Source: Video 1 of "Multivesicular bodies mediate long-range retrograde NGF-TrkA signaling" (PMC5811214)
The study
The authors use cultured mouse sympathetic neurons to ask which kind of vesicle carries the nerve growth factor (NGF) receptor TrkA along axons to cell bodies. Neurons grow in microfluidic chambers that separate distal axons from cell bodies.

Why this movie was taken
It is part of the live imaging of TrkA together with tagged endosome proteins. Neurons from Flag-TrkA knock-in mice express EGFP-Rab5 (cyan), a marker of early endosomes, from a lentivirus. Flag-TrkA (magenta) was labelled by applying fluorescent anti-Flag antibody to the distal axons, where NGF is then added in this assay. The field shows distal axons. Top panel: merge; middle: Flag-TrkA; bottom: EGFP-Rab5. Numbered circles are the authors' marks on individual Flag-TrkA endosomes. Retrograde (toward the cell bodies) is to the right. Not every axon expresses the EGFP marker. Spinning disk microscopy, 37 °C, 2 frames per second; the printed clock runs 00:00 to 04:24, read as min:s. No scale bar is given.

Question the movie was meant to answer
How do Flag-TrkA endosomes with and without EGFP-Rab5 behave in distal axons over time?

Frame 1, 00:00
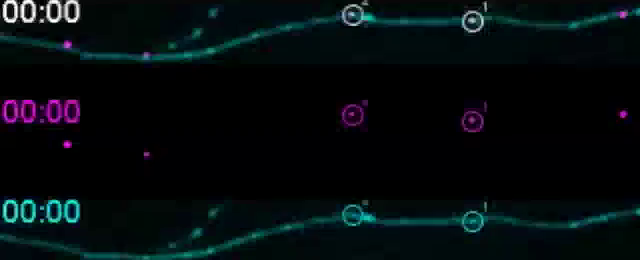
Sympathetic neurons depend on NGF secreted by their targets, so a survival signal received at the axon tip has to travel a long way to the cell body. NGF binds TrkA on the distal axon, the receptor is endocytosed, and dynein is known to haul TrkA-bearing vesicles along microtubules toward the soma. What kind of vesicle makes the journey is the open question. Rab5 defines early endosomes, where newly internalised cargo is sorted; elsewhere, maturation replaces Rab5 with Rab7. If early endosomes are the carriers, moving TrkA should keep Rab5; if not, Rab5-positive TrkA should mostly linger locally.

At the start, this axon holds only a few discrete Flag-TrkA puncta, well separated. Because the antibody was given to distal axons, they report receptor that was exposed there, probably now in endosomes, though one frame cannot exclude surface clusters. EGFP-Rab5 fills the axon as a continuous signal, probably a cytosolic pool plus unresolved vesicles, with brighter spots that are likely early endosomes. Endosome 1 coincides with a modest Rab5 brightening; endosome 2 lies just distal to a bright Rab5 accumulation, so its overlap is uncertain. Several Rab5 spots carry no detectable TrkA, as expected for endosomes handling other cargo. Motility cannot be judged yet.

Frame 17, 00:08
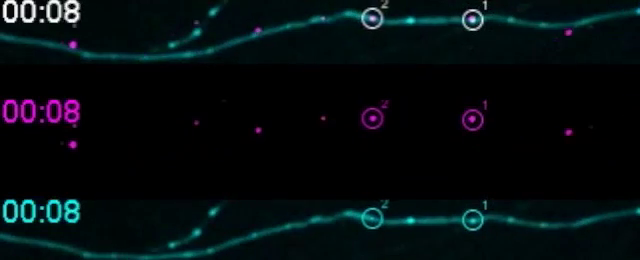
TrkA vesicles are already behaving in different ways. Endosome 1 stays put with its Rab5 spot. Endosome 2 barely moves for about five seconds, then creeps retrograde, perhaps as dynein begins to engage. The bright Rab5 accumulation beside it was a separate object, which settles the earlier doubt: it moves retrograde without detectable TrkA, then stalls partway toward endosome 1. So an early endosome can make short excursions here, with other cargo or too little labelled TrkA to see. Endosome 2 itself shows little Rab5 above the diffuse axonal level, though a weak coat could be hidden.

Unnumbered TrkA vesicles travel farther. One on the soma side leaves this stretch along the marked axon within the first few seconds. A more distal one runs quickly along or beside this axon until about 00:06, then slows, covering in eight seconds nearly the initial gap between endosomes 2 and 1, and I cannot follow a matching Rab5 spot with it. Another moves retrograde off the marked axon, probably in one lacking EGFP-Rab5, so its Rab5 status is unknown.

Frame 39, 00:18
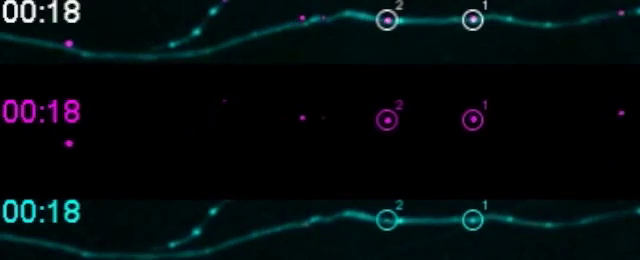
TrkA vesicles are moving retrograde in starts and stops, while endosome 1 stays parked with its Rab5 signal. Endosome 2 creeps toward the soma, pauses for about three seconds, then advances again, and still carries little Rab5 above the axonal background. The neighbouring Rab5 accumulation, which had gone retrograde, now drifts back distally and dims, so the gap between them closes. That reversal suggests dynein and kinesin compete on this early endosome, or that it is loosely tethered. The two signals still lie side by side, so docking or fusion is only a possibility.

The unnumbered distal TrkA vesicle keeps going retrograde without a convincing Rab5 partner, then slows near a faint, stationary TrkA punctum. The off-axis vesicle catches up with another faint punctum, stalls over it for about two seconds, then moves on and jumps retrograde, while the faint one stays in its old place. That punctum was already there before the vesicle arrived, so this is one carrier passing a parked organelle and not fission. So far, movement does not require bright Rab5.

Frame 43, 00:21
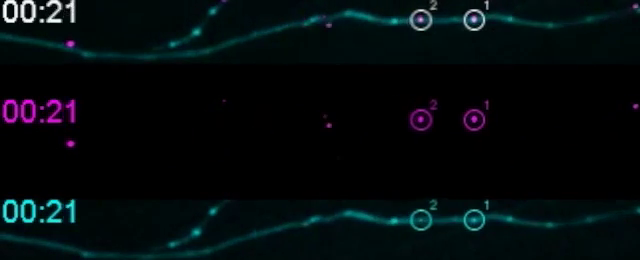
Endosome 2 makes its clearest retrograde run so far, probably dynein-driven, and overtakes the bright Rab5 accumulation instead of merging with it. Most of the advance comes in the first second or so, then it slows, having closed over a third of its gap to endosome 1. The accumulation barely shifts and brings no detectable TrkA, so the earlier docking or fusion idea loses support: the two passed as separate organelles, perhaps on different microtubules. Away from that accumulation, the Rab5 beside endosome 2's TrkA is no brighter than in the neighbouring axon. The tiny dot at the circle's centre looks alike in both channels and probably belongs to the tracking mark, so it is not evidence of a Rab5 coat.

Endosome 1 remains parked with its Rab5 signal. The unnumbered distal TrkA vesicle reaches the faint punctum and passes beside it, now off the Rab5-labelled axon. It may therefore lie in an unlabelled neighbour, so its missing Rab5 partner should not count as evidence for Rab5-free transport. The off-axis vesicle on the soma side also advances retrograde.

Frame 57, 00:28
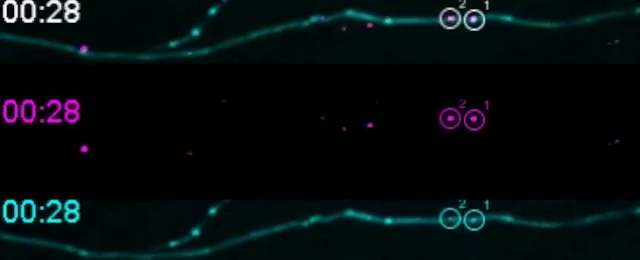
Endosome 2 keeps hauling TrkA toward the soma in bursts, closing more than half its remaining gap to the parked endosome 1. It advances early, slips back slightly, holds nearly still from 00:25 to 00:26, then makes its largest move just before 00:28. Such a stop-and-go run fits a dynein-driven organelle meeting intermittent drag or opposing kinesin. Apart from the mark's central dot, the Rab5 around its TrkA does not rise above the neighbouring axon, whereas endosome 1's clearly does. Bright off-axis TrkA vesicles give no Rab5-channel signal, so bleed-through does not explain endosome 1's Rab5. The bright Rab5 accumulation drifts slightly distally, without TrkA.

Beside the axon, probably in an unlabelled neighbour, a TrkA vesicle creeps and then jumps retrograde around 00:25–00:26, leaving a dim punctum behind. That could be fission, or two unresolved vesicles parting. A more distal TrkA vesicle advances, then slows as it reaches the Rab5-labelled axon.

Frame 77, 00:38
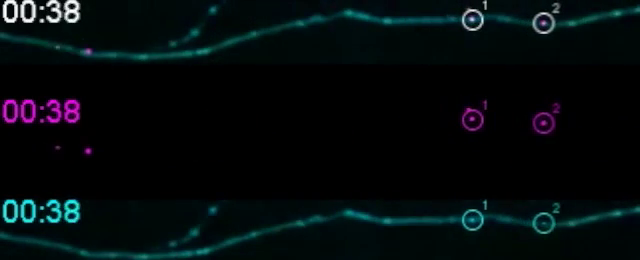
Endosome 2 catches up with the parked endosome 1, stops against it, then breaks free and runs on toward the soma. The two TrkA signals overlap from about 00:29 to 00:31, then separate by 00:33. Endosome 2 keeps going and slows after 00:36, ending roughly three times as far beyond endosome 1 as it had been behind it. The pause may be steric drag from a stationary organelle, or a brief contact. Both emerge with similar TrkA signals and endosome 1 keeps its brighter Rab5, so nothing suggests lasting fusion or a large Rab5 transfer. Endosome 2's tiny Rab5 dot remains doubtful, because it stays centred in the mark even when TrkA sits slightly off-centre.

An unnumbered TrkA vesicle beside the axon jumps retrograde past the stationary Rab5 accumulation without pulling it along, then dims short of endosome 1. A small punctum beside endosome 1 at 00:38 may be the same vesicle. Distally, another TrkA vesicle enters and moves quickly retrograde, while the brighter one ahead barely advances.

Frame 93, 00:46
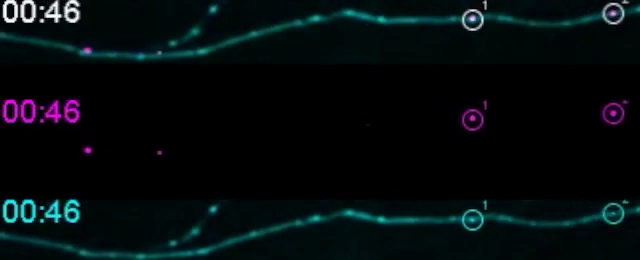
TrkA endosomes overtake parked organelles twice more, so a stationary vesicle does not block the axon's retrograde traffic. Endosome 2 creeps until about 00:41, runs between 00:41 and 00:43, slows for about a second, then runs again, roughly doubling its lead over the still-parked, Rab5-bearing endosome 1. During the first run it passes a Rab5 spot that stays where it was, so this early endosome is not picked up or towed. Endosome 2's TrkA brightens around 00:41, probably through refocusing; merger with the off-axis vesicle, last seen just past endosome 1 at 00:39, is possible but untraced. Its own tiny Rab5 dot is still uninterpretable.

Distally, the smaller TrkA vesicle reaches the brighter stationary one, overlaps it at 00:40, emerges on the soma side by 00:41 and runs farthest after 00:44. Its exit, with the brighter punctum left in place, favours passing over lasting fusion, although a brief exchange of receptor cannot be excluded. Its Rab5 cannot be resolved from the axon.

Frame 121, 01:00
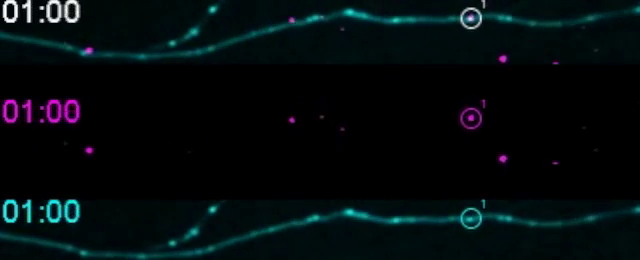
Endosome 2 completes its trip across this stretch of axon, carrying TrkA out on the soma side by 00:50, while endosome 1 stays essentially parked with its Rab5 signal. The pair therefore contrast in mobility, but endosome 2's low Rab5 content remains unproven.

The smaller distal TrkA vesicle also runs retrograde in bursts: it moves fast until 00:53, dims briefly around 00:50, probably by leaving focus, nearly stops until 00:57, then advances again more slowly. It follows or borders the Rab5-labelled axon without a convincing Rab5 partner. The brighter vesicle it passed has barely moved, so neighbouring TrkA vesicles differ in motor engagement or tethering.

The TrkA-poor Rab5 accumulation slips slightly distally, hops retrograde at about 00:50, then stalls, another short excursion. That is how it behaves here and not a general rule: in hippocampal axons, Rab5 endosomes range from stationary to long-range retrograde movers (PMC6385319). Near endosome 1 but off its axon, a bright TrkA vesicle enters and halts by 00:55, probably in an unlabelled neighbour, so its Rab5 status is unknown.

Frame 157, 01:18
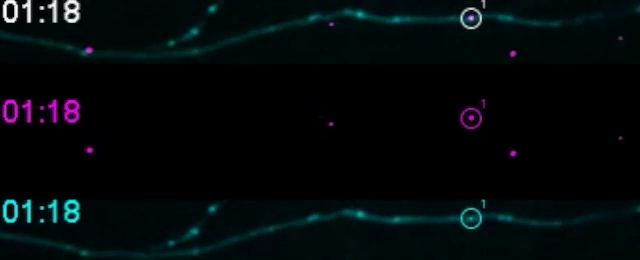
TrkA traffic now splits into sustained retrograde runs and long pauses. Near endosome 1 but off its axon, one TrkA vesicle enters and advances at every stage toward the soma, fading by 01:18 as it nears the soma-side end of the field. The vesicle behind it, described as halted at 00:55, makes one more short retrograde step by 01:03 and then stops. Both are probably in unlabelled axons, so the contrast probably reflects motor engagement or tethering but says nothing about Rab5.

The smaller distal TrkA vesicle creeps until 01:06, almost disappears around 01:08–01:11, probably by leaving focus, and apparently reappears farther retrograde before slipping back slightly by 01:18. It is now beside the Rab5-labelled axon, so it may belong to a neighbour, and its missing Rab5 partner should carry no weight.

Endosome 1 and the bright distal vesicle stay put. The axonal Rab5 and the parked TrkA vesicles dim together, which points to a drifting focus, and endosome 1's Rab5 still stands above its axon. The TrkA-poor Rab5 accumulation stretches slightly retrograde without travelling.

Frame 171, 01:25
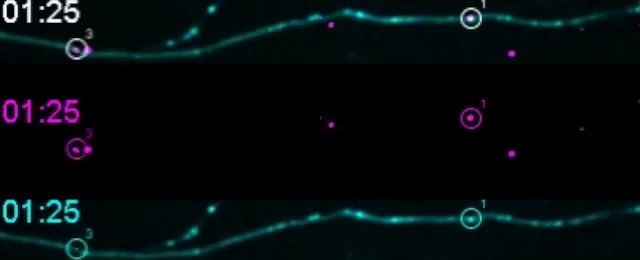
TrkA transport is nearly at rest until 01:23: endosome 1, the bright distal vesicle, the smaller vesicle beside the axon and the halted off-axis vesicle all hold position within small jitter. The long pauses seen earlier thus persist, probably through tethering or inactive dynein. The exception is the soma-side vesicle, which becomes too faint to follow after about 01:20, with a hint of further retrograde movement.

The axon tip then sends in a new carrier. Endosome 3 is first seen well distal to the bright stationary vesicle and within about a second has run along the labelled axon to lie just behind it at 01:25. It therefore arrived from farther distally and did not bud from its neighbour. The tiny dot at its centre belongs to the mark, and the surrounding Rab5 is no brighter than the axon. A dim TrkA punctum also appears beyond endosome 1, off the axon.

Both markers brighten abruptly at 01:25, so none of this reports Rab5 recruitment or receptor gain. Such a sudden, shared recovery fits refocusing.

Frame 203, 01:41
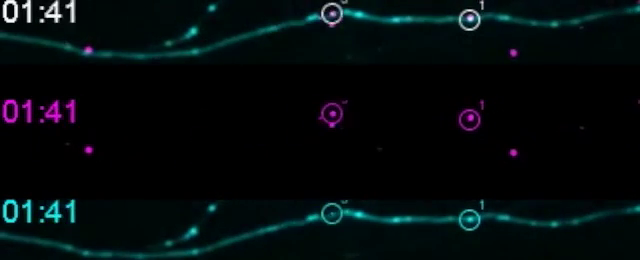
Endosome 3 makes a sustained retrograde run, carrying TrkA about two-thirds of the way from its starting point to endosome 1, probably by persistent dynein activity. It passes the bright distal vesicle by 01:27, slows noticeably between 01:30 and 01:33 near where the second Rab5-labelled process meets this axon, then resumes a fairly steady pace. The bright vesicle stays in place without an obvious loss of TrkA, as expected if endosome 3 simply overtook it.

Endosome 3 follows the bends of the Rab5-labelled axon, and by 01:41 it is resolved from the smaller off-axis vesicle beside it, which makes transport inside the labelled axon likely. Beyond the mark's own central dot, its Rab5 does not rise above the axonal level, while endosome 1 stays parked with clear Rab5. Nor does it visibly tow the early endosomes it passes. This repeats endosome 2's behaviour, although low Rab5 remains possible. Endosome 3's TrkA brightens after 01:33, probably through refocusing.

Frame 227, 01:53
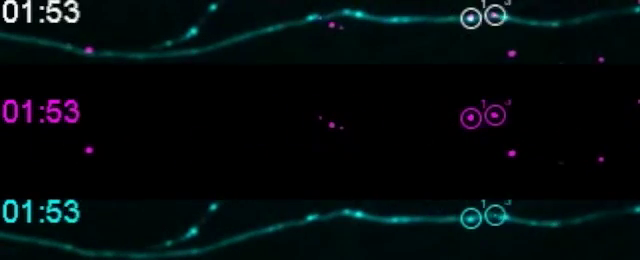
Endosome 3 keeps carrying TrkA toward the soma and overtakes the parked endosome 1, repeating endosome 2's earlier passage. It moves in uneven steps until 01:46, makes its fastest run between 01:46 and 01:51, when it passes endosome 1, then slows just beyond it. That fits dynein-driven transport with variable drag or motor engagement. The two TrkA signals lie close together at 01:51 and are clearly separate by 01:53, while endosome 1 keeps its place, its TrkA and its clear Rab5. Passing is therefore likelier than lasting fusion, though brief contact remains possible.

Endosome 3 also crosses Rab5 spots at the axon's bend and beyond without towing them. The Rab5 inside its mark at 01:43 belongs to that bend, because it stays behind. The tiny centred dot still cannot prove low Rab5.

Off the axon, another TrkA vesicle enters on the soma side by 01:45, advances slightly, then slips back, while the longer-standing stationary vesicles, including the bright distal one, hold position.

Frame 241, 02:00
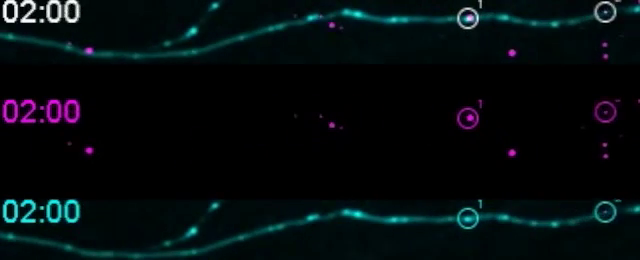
Endosome 3 completes its passage toward the soma side of this axon segment, while endosome 1 stays parked with bright TrkA and clear Rab5. Endosome 3 runs quickly until 01:57, with a slower step around 01:55–01:56, then decelerates through 02:00, consistent with dynein working against variable drag. It passes two Rab5 spots that hold position, so these early endosomes are again not swept along.

Endosome 3's TrkA drops sharply at 01:57, partly recovers, and is very weak by 02:00. This is probably loss of focus rather than receptor loss. The tiny dot left at 02:00 looks alike in both channels, which strengthens the suspicion that it belongs to the mark and is not evidence of Rab5.

Off the axon, a dim TrkA vesicle moves retrograde and draws level with a nearly stationary one by 01:58–02:00. The two stay resolved, so they have not fused. The bright distal vesicle has not moved, and a faint TrkA punctum just behind it only jitters in place, so it too looks parked.

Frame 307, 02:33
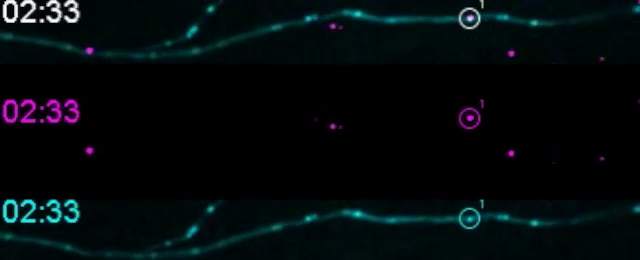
TrkA traffic in this axon falls back to rest once endosome 3 has gone, which is no longer detectable by 02:05. Endosome 1 stays parked with its TrkA and a recognisable Rab5 spot, now for two and a half minutes, while the bright distal vesicle and the off-axis vesicle near endosome 1 also hold position. Such long immobility suggests tethering or inactive dynein, and the off-axis cases cannot be linked to Rab5. Of the two side-by-side soma-side vesicles, one runs on retrograde and out of view by about 02:05; the other stays almost still and dims by 02:33.

The early endosomes are not static. Between endosome 1 and the soma, a Rab5 spot moves distally at about 02:14–02:17 and coincides with a weaker one. Rab5 is known to promote early endosome fusion, so this could be fusion, but a weaker shoulder reappears at 02:22, so transient overlap is equally possible. Farther distally, another Rab5 spot passes beyond the bright TrkA vesicle in a retrograde run from about 02:21 to 02:28, then slips back. None of these carries detectable TrkA, so Rab5 endosomes can be motor-driven in both directions even while TrkA rests.

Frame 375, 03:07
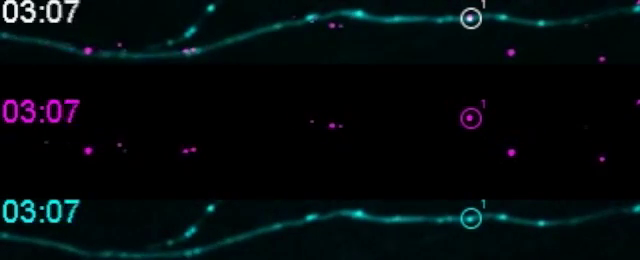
The distal axon sends out a TrkA vesicle that appears to carry Rab5, ending the lull. From about 02:35 a faint TrkA punctum and a Rab5 brightening set off together from the same distal place, move retrograde along this axon, pass the parked bright vesicle around 02:46 and are still together at 02:51. They cover over four-fifths of the original gap between endosomes 2 and 1 in sixteen seconds. Midway the Rab5 meets an existing Rab5 spot and its peak lies slightly ahead of the TrkA, so a mixed or elongated early endosome is likely, though two neighbouring organelles moving in step are possible. Afterwards the Rab5 creeps on and TrkA is no longer seen with it.

By 03:01 several more dim TrkA puncta follow, and by 03:07 some have passed the bright vesicle. Two reach the junction with the second Rab5-labelled process, where Rab5 was already concentrated, so that overlap is uninformative.

Off the axon, another TrkA vesicle runs retrograde past a nearly stationary one between 02:38 and 02:50, and is gone by 02:55. Endosome 1 remains parked with clear Rab5; both markers dim by 02:44 and recover abruptly, which indicates focus.

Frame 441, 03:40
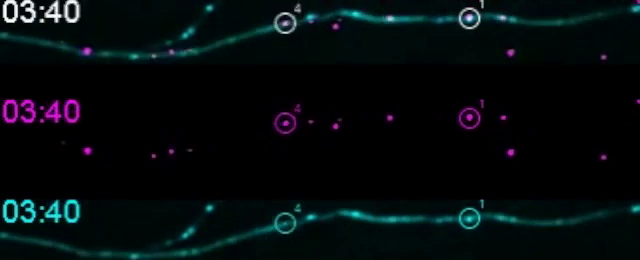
The distal axons are now sending TrkA toward the soma as a convoy, with several vesicles moving retrograde past organelles that stay parked. Endosome 4 enters from the axon-tip side at about 03:19, runs past a small parked punctum and then the bright stationary vesicle by 03:24, and waits just beyond it for about five seconds. It restarts at 03:29, runs, pauses briefly and runs again, ending about halfway to endosome 1. This stop-and-go travel suggests dynein engaging intermittently or meeting local drag. It crosses slower puncta near the axon junction and follows the Rab5-labelled axon. Its faint central Rab5 dot carries the same mark ambiguity as before.

Ahead of it, dim vesicles from the 03:07 group climb the axon and bunch near its upper bend by 03:28. One then apparently passes endosome 1 by 03:40; the Rab5 spot it overlaps was already there, so that overlap is not evidence of shared membrane. Another vesicle leaves along or beside the second process, so not all this traffic belongs to one axon. Endosome 1 remains parked with clear Rab5.

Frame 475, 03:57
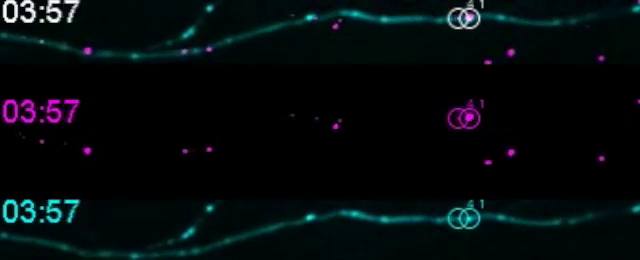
Endosome 4 carries TrkA up to the parked endosome 1 in a fast run followed by a slow approach. It moves quickly until about 03:48, slows and nearly stops by 03:53, then advances again, consistent with dynein working against variable drag. It crosses the Rab5 spots at the axon's bend without taking them along. By 03:57 its TrkA can no longer be separated from endosome 1's, so whether it passes, docks or fuses is open.

A dim vesicle ahead of it reaches endosome 1 first: it is just distal at 03:48, unresolved by 03:51, and endosome 1's TrkA then looks larger and brighter. No punctum clearly emerges beyond, so this is the best candidate yet for docking or fusion, although simple stalling alongside fits equally well.

Another convoy member, already past endosome 1, probably runs on and dims. Two junction vesicles advance, then hesitate, while new TrkA arrives distally by 03:57. Endosome 4's faint Rab5 dot remains uninterpretable.

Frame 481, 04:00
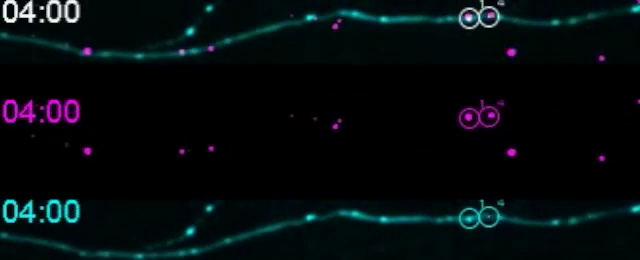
Endosome 4 breaks away from the parked endosome 1 and carries TrkA on toward the soma, repeating the passages of endosomes 2 and 3. Two TrkA puncta are just distinguishable by 03:58, and the leading one then accelerates until they are fully separate at 04:00. Endosome 1 keeps its position, bright TrkA and clear Rab5, so lasting fusion with endosome 4 is unlikely. Only one punctum has emerged, however, and it looks brighter than the faint signal marked 4 at 03:57; it could instead be the earlier dim arrival, so docking of one vesicle remains possible. The Rab5 dot at 04:00 again sits at the mark's centre while TrkA lies slightly off-centre, so it probably does not report low Rab5.

Off the axon, a TrkA vesicle runs retrograde into a stationary one and becomes inseparable from it by 04:00, through overlap, docking or fusion. Near the axon junction, one TrkA vesicle advances, then slips back, while its neighbour creeps forward.

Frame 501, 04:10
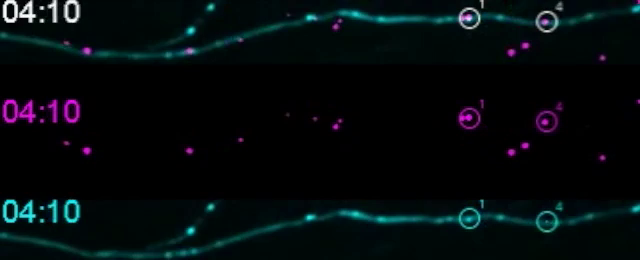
Endosome 4 hauls its TrkA away from the parked endosome 1 in a stop-and-go run. It moves fastest until about 04:03, slows to near rest between 04:06 and 04:08, then advances again to the edge of a stationary Rab5 spot. It leaves another early endosome where it was, just beyond endosome 1, so once more it tows none. Variable drag or dynein engagement would explain this.

A second TrkA punctum becomes resolved on endosome 1's distal side by 04:03 and stays there. No vesicle is seen approaching, so the dim arrival probably stalled alongside, which weakens the fusion idea, although fission of endosome 1 is possible. Endosome 1's Rab5 stays clear.

Distal to the axon junction, a TrkA-poor Rab5 spot moves retrograde in steps until about 04:07, so an early endosome can travel here without visible TrkA. At the junction, the rear TrkA vesicle slips back, then advances and halts, while its neighbour jumps ahead between 04:06 and 04:08. The inseparable off-axis pair parts soon after 04:00: one vesicle remains and the other creeps retrograde, so lasting fusion is unlikely. TrkA brightens behind the bright distal vesicle, through arrival or refocusing.

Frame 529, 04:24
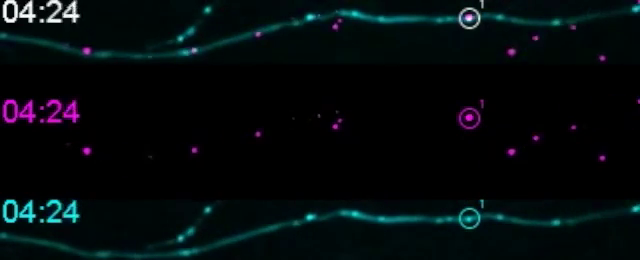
Endosome 4 completes the third marked TrkA delivery toward the soma, while Rab5-bearing endosome 1 remains parked to the end. Endosome 4 steps past the stationary Rab5 spot at about 04:14, creeps until 04:17, then runs on and is gone by 04:24. Its TrkA fades from about 04:15, probably by leaving focus; the matching dots left in both channels show that the mark creates this apparent Rab5. A TrkA-poor early endosome meanwhile moves distally and apparently joins the stationary spot, through overlap or fusion. At the axon junction another stops beside a TrkA vesicle, and beyond it a third appears to leave retrograde as its TrkA neighbour stays.

Endosome 1's TrkA companion becomes inseparable by 04:17, and the signal bulges on its soma side from 04:19, so docking or fusion remains possible. Off-axis, one TrkA vesicle departs after 04:17, and a newcomer apparently passes the stationary vesicle by 04:24.

Together, the three marked carriers lack demonstrable Rab5 and cross past parked endosome 1, favouring a non-early-endosome carrier. The exception to weigh is the unmarked vesicle of about 02:35–02:51, whose TrkA and Rab5 seemed to move together, so Rab5 does not strictly mean immobility. Few endosomes were sampled.

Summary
Sympathetic axons must carry target-derived NGF signals to distant cell bodies. Known work has dynein hauling internalised TrkA along microtubules; here Flag-TrkA, labelled at distal axons, splits into travelling and parked pools. Endosome 1 overlaps a Rab5 spot and stays nearly in place from 00:00 to 04:24. Endosome 2 creeps, then runs in bursts, overlaps endosome 1 around 00:29–00:31, and leaves by 00:50. Endosome 3 (entering just before 01:25, gone soon after 02:00) and endosome 4 (03:19–04:23) come in from the axon-tip side and make the same retrograde trip past endosome 1, pausing and accelerating, probably through changing dynein engagement or drag. Traffic is uneven: a lull follows endosome 3, then a faint TrkA vesicle appears to travel with a Rab5 spot (about 02:35–02:51), and a group of dim TrkA vesicles follows. A bright distal TrkA vesicle stays parked from about 00:35, probably tethered or without active motors. TrkA-poor Rab5 endosomes mostly hold position, but some make excursions in both directions, and marked carriers do not tow those they pass.

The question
Partly answered. The clearest Rab5-positive TrkA endosome (1) stays parked throughout (00:00, 00:38, 01:41, 03:07, 04:24). Endosomes 2, 3 and 4 travel retrograde past it (endosome 2 beyond it at 00:38; endosome 3 approaching at 01:41 and past it at 01:53; endosome 4 past it at 04:00), and away from other Rab5 spots the Rab5 around their TrkA is about the level of the neighbouring axon, against about 1.65 times at endosome 1. This favours a carrier other than an early endosome. The contrast is not absolute: an unmarked, dim TrkA vesicle and a Rab5 spot moved retrograde together for about sixteen seconds (02:35–02:51), so a Rab5-positive TrkA endosome can probably move, at least over this distance. Rab5 endosomes elsewhere range from stationary to long-range retrograde movers (hippocampal axons, PMC6385319), and in sympathetic axons retrograde TrkA has been found with Rab7 and Rab11 (PMC5856830). Other limits are the few endosomes sampled, weak Rab5 hidden by the axonal background, and off-axis TrkA that probably lies in axons without EGFP-Rab5. The tiny dots inside the circles belong to the marks and report no Rab5. Lack of Rab5 does not guarantee movement either, and the carrier's identity is not shown.

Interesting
1. Parked TrkA endosomes do not block traffic. Endosomes 2, 3 and 4 pass endosome 1, and 2 and 4 hesitate near it, so brief contact or drag is possible. I am confident of the passing but unsure of any exchange. Two-colour receptor pulses or correlative electron microscopy could test this.

2. A moving TrkA vesicle seems to carry Rab5 at 02:35–02:51. It could be an early endosome on a short excursion, one maturing as it travels, or two organelles moving in step. I am fairly confident of the co-movement, less of shared membrane, because both signals are weak and their peaks separate slightly midway. Simultaneous two-channel imaging with Rab7 could decide.

3. TrkA carriers come in bouts, with a lull after 02:05 and a convoy by 03:07–03:40. This could reflect pulsed internalisation or release from the axon tip; confidence is low, because focus varies and several axons contribute. Longer movies of single axons, with timed NGF addition or blocked endocytosis, would help.

4. Some TrkA is held for minutes, in endosome 1 and the bright distal vesicle, which could be local signalling platforms, sorting stations or stalled organelles. The immobility is clear but its function is a guess. Sensors of TrkA activity and dynein imaging could separate these.

